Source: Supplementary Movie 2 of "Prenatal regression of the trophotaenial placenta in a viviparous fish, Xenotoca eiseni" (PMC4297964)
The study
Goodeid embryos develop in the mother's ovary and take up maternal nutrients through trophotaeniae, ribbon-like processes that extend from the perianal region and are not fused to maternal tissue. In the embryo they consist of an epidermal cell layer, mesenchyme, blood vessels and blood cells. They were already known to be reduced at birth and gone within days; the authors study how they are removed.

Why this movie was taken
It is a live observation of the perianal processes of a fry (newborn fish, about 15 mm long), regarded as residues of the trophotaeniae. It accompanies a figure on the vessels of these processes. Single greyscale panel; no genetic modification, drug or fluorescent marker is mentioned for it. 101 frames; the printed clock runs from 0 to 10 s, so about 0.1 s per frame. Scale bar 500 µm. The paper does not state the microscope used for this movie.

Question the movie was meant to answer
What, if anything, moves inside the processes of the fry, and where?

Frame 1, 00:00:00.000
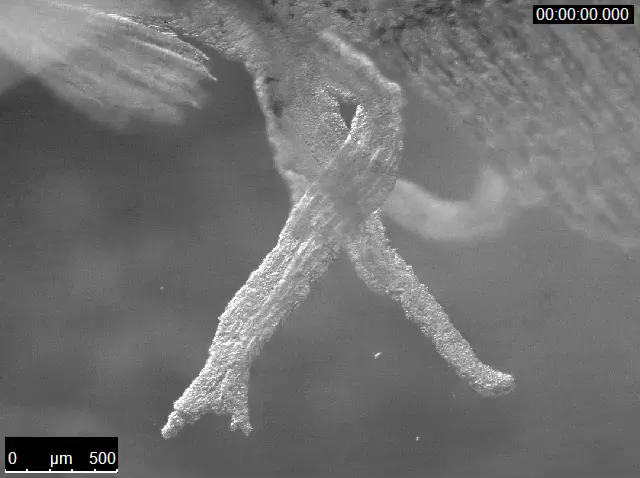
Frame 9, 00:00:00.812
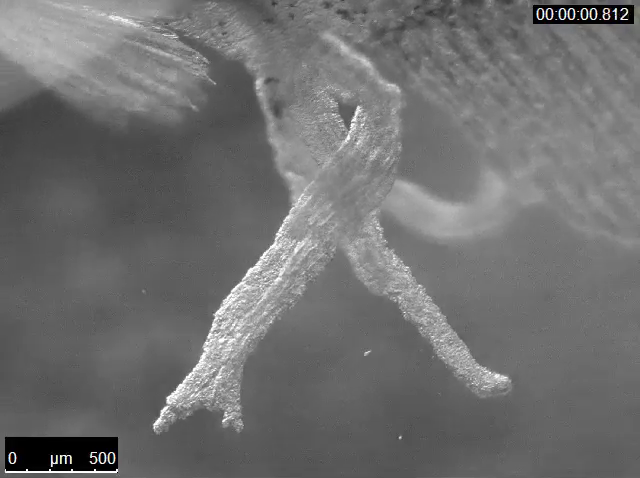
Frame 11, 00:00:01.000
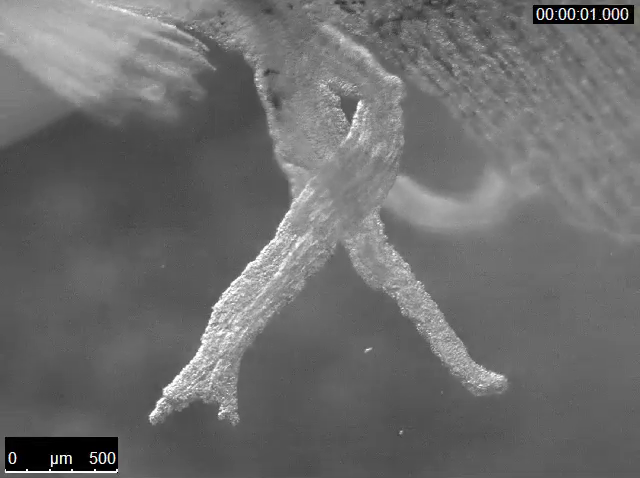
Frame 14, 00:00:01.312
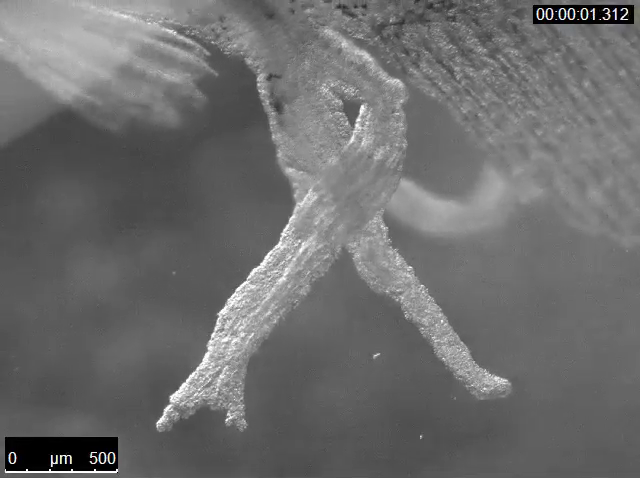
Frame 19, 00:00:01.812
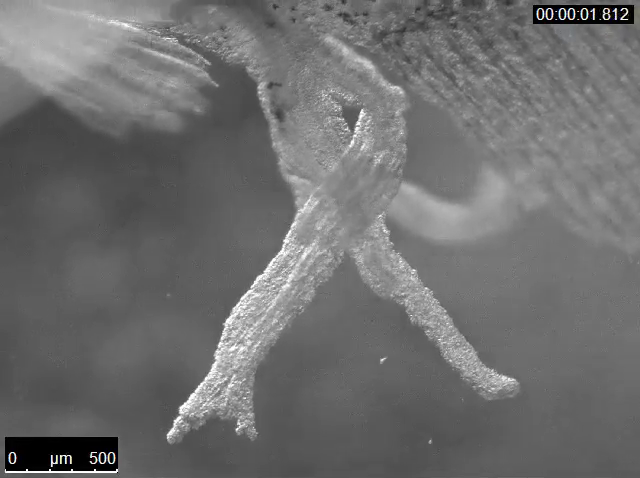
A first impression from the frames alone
The end of a placental residue that has lost its role is probably still perfused. After correction for ribbon movement, the notes found frame-to-frame brightness variance about one and a half times higher along narrow lanes than in the tissue between. This held in nearly every stretch, including the calm ones, and the lanes match vessels carrying blood cells in the authors' enlarged recording. The contact sheets alone do not show it, and no single cell can be followed. If real, circulation outlasts the absorptive role. Removal would then not begin simply by cutting off blood to the whole process, and vessels could still bring in immune cells or carry away breakdown products (inference).

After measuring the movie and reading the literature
Blood still flows in the shrinking placenta tip
In one newborn goodeid fish, blood cells still appear to run through vessel loops in the forked end of the shrinking placental ribbon, as the authors themselves reported, with little movement detected in the outermost lobes.

A goodeid embryo feeds through ribbons that hang from its hindgut; at birth these are shrinking. The reader noticed that brightness in the forked end of one ribbon flickers more along narrow lanes than between them, and took this to mean that blood still runs there.

First, what the movie cannot show. No cell can be followed in it, and only 1 of 4 lanes has a displaced frame-to-frame peak beyond chance; two others peak at zero, as leftover ribbon motion would.

The flicker itself is real. I located the vessels in the authors' enlarged recording, where lanes and loops stand out, and laid that map over the main movie by shape and texture. Lane variance was 2.2 times that of the tissue between, and 1.59 times after adjusting for texture, raised in 5 of 5 blocks of time. Shifted maps all matched worse, which was the reader's own refutation test. So did 35 of 35 rotated maps; static texture from the enlargement predicted nothing, and the adjusted ratio was 1.58 (1.42-1.73).

In the enlargement, 7 of 7 lanes flicker at least four times more (SD) than 3 of 3 controls. Displacement beats permuted frames in 4 of 5 lanes over the first 64 frames, but in only 2 of 5 over the last 22, though the flicker persists in all five. The embryo movie shows similar lanes by eye. Circulation in this fork is thus well supported, in one fry.

It is also the paper's own result. The text says blood cells circulate through the regressed processes, citing this movie and its enlargement. The supplement names the enlargement the 'turned edge of the circulation pathway'. Injected dye fills the vessels of another fry (Fig. 3e), and the model is 'regression without vascular disruption'. The Discussion already considers why circulation should not be arrested. Delivery of immune cells or removal of debris is untested.

One weak lead remains. Movement is nearly absent from the outer part of both lobes, although they are as sharply focused as the perfused fork. One branch toward the right fork held cells that rocked along the vessel with the body's sway rather than streaming, but in the later window control tissue moved too, so this is not secure. Flow may be failing first at the tips; cold, depth or original anatomy could equally explain it. I give it 0.2. Several warm fry, filmed fast over the days after birth with dye in the blood, would decide.

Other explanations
1. Residual ribbon motion on coarse texture: it raises variance over the whole surface and explains the zero-shift peaks of 2 of 4 S2 lanes. But static texture does not predict the residual (r at most 0.05), rotated maps fail at 35 of 35 angles, and the interval stays above 1.4. 0.02. 2. Codec or lighting flicker: would not follow vessels; one codec line in S3 at y about 325 follows no vessel. Under 0.01. 3. Particles in the water: seen, but as separate blobs outside the tissue. Under 0.01. 4. Cells shaken in stagnant vessels: main S3 lanes decorrelate within one frame (r at zero shift -0.10 to 0.08) and several show displacement; the loss of significance in 3 of 5 lanes in the short late window keeps this open for individual lanes. 0.02 for the fork.

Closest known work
PMC4297964 (source, opened in full): nearest known; the same claim from the same movie, its enlargement and dextran. What is left as new is only a measurement with nulls, and the unproven hint that the outer lobes lack flow. PMC8278012 (opened at passages): same species and organ, nutrient uptake; passages found say nothing on regression. PMC11020335 (opened at passages): frog gill resorption, vessels dwindle and are not seen at the end; fixed tissue, another organ. PMC6426756 (opened at passages): Xenopus tail resorption; passages found on blood concern hormone levels. PMC3795766 (opened by word search, no match for stall or oscillation; opening of abstract seen) and PMC3419171 (opening of abstract only): zebrafish vessel pruning linked to changes in flow; leads for the quiet branch, not tests of it.

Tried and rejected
Plain variance map of S2: mostly texture and bright edge. S2 kymographs: no tracks, 1 of 4 lanes with displaced peak. Direction in S3 lane B: not significant in either window (p=0.08, 0.47); Bup and 'thin' not significant late (p=0.37, 0.22). Pulse period from lane energy: 14.6-19 frames, too scattered for a heart rate. Rocking branch in the late S3 window: not separable from tissue motion. S3 frames 65-78 left out (large sweep, registration down to 0.91).

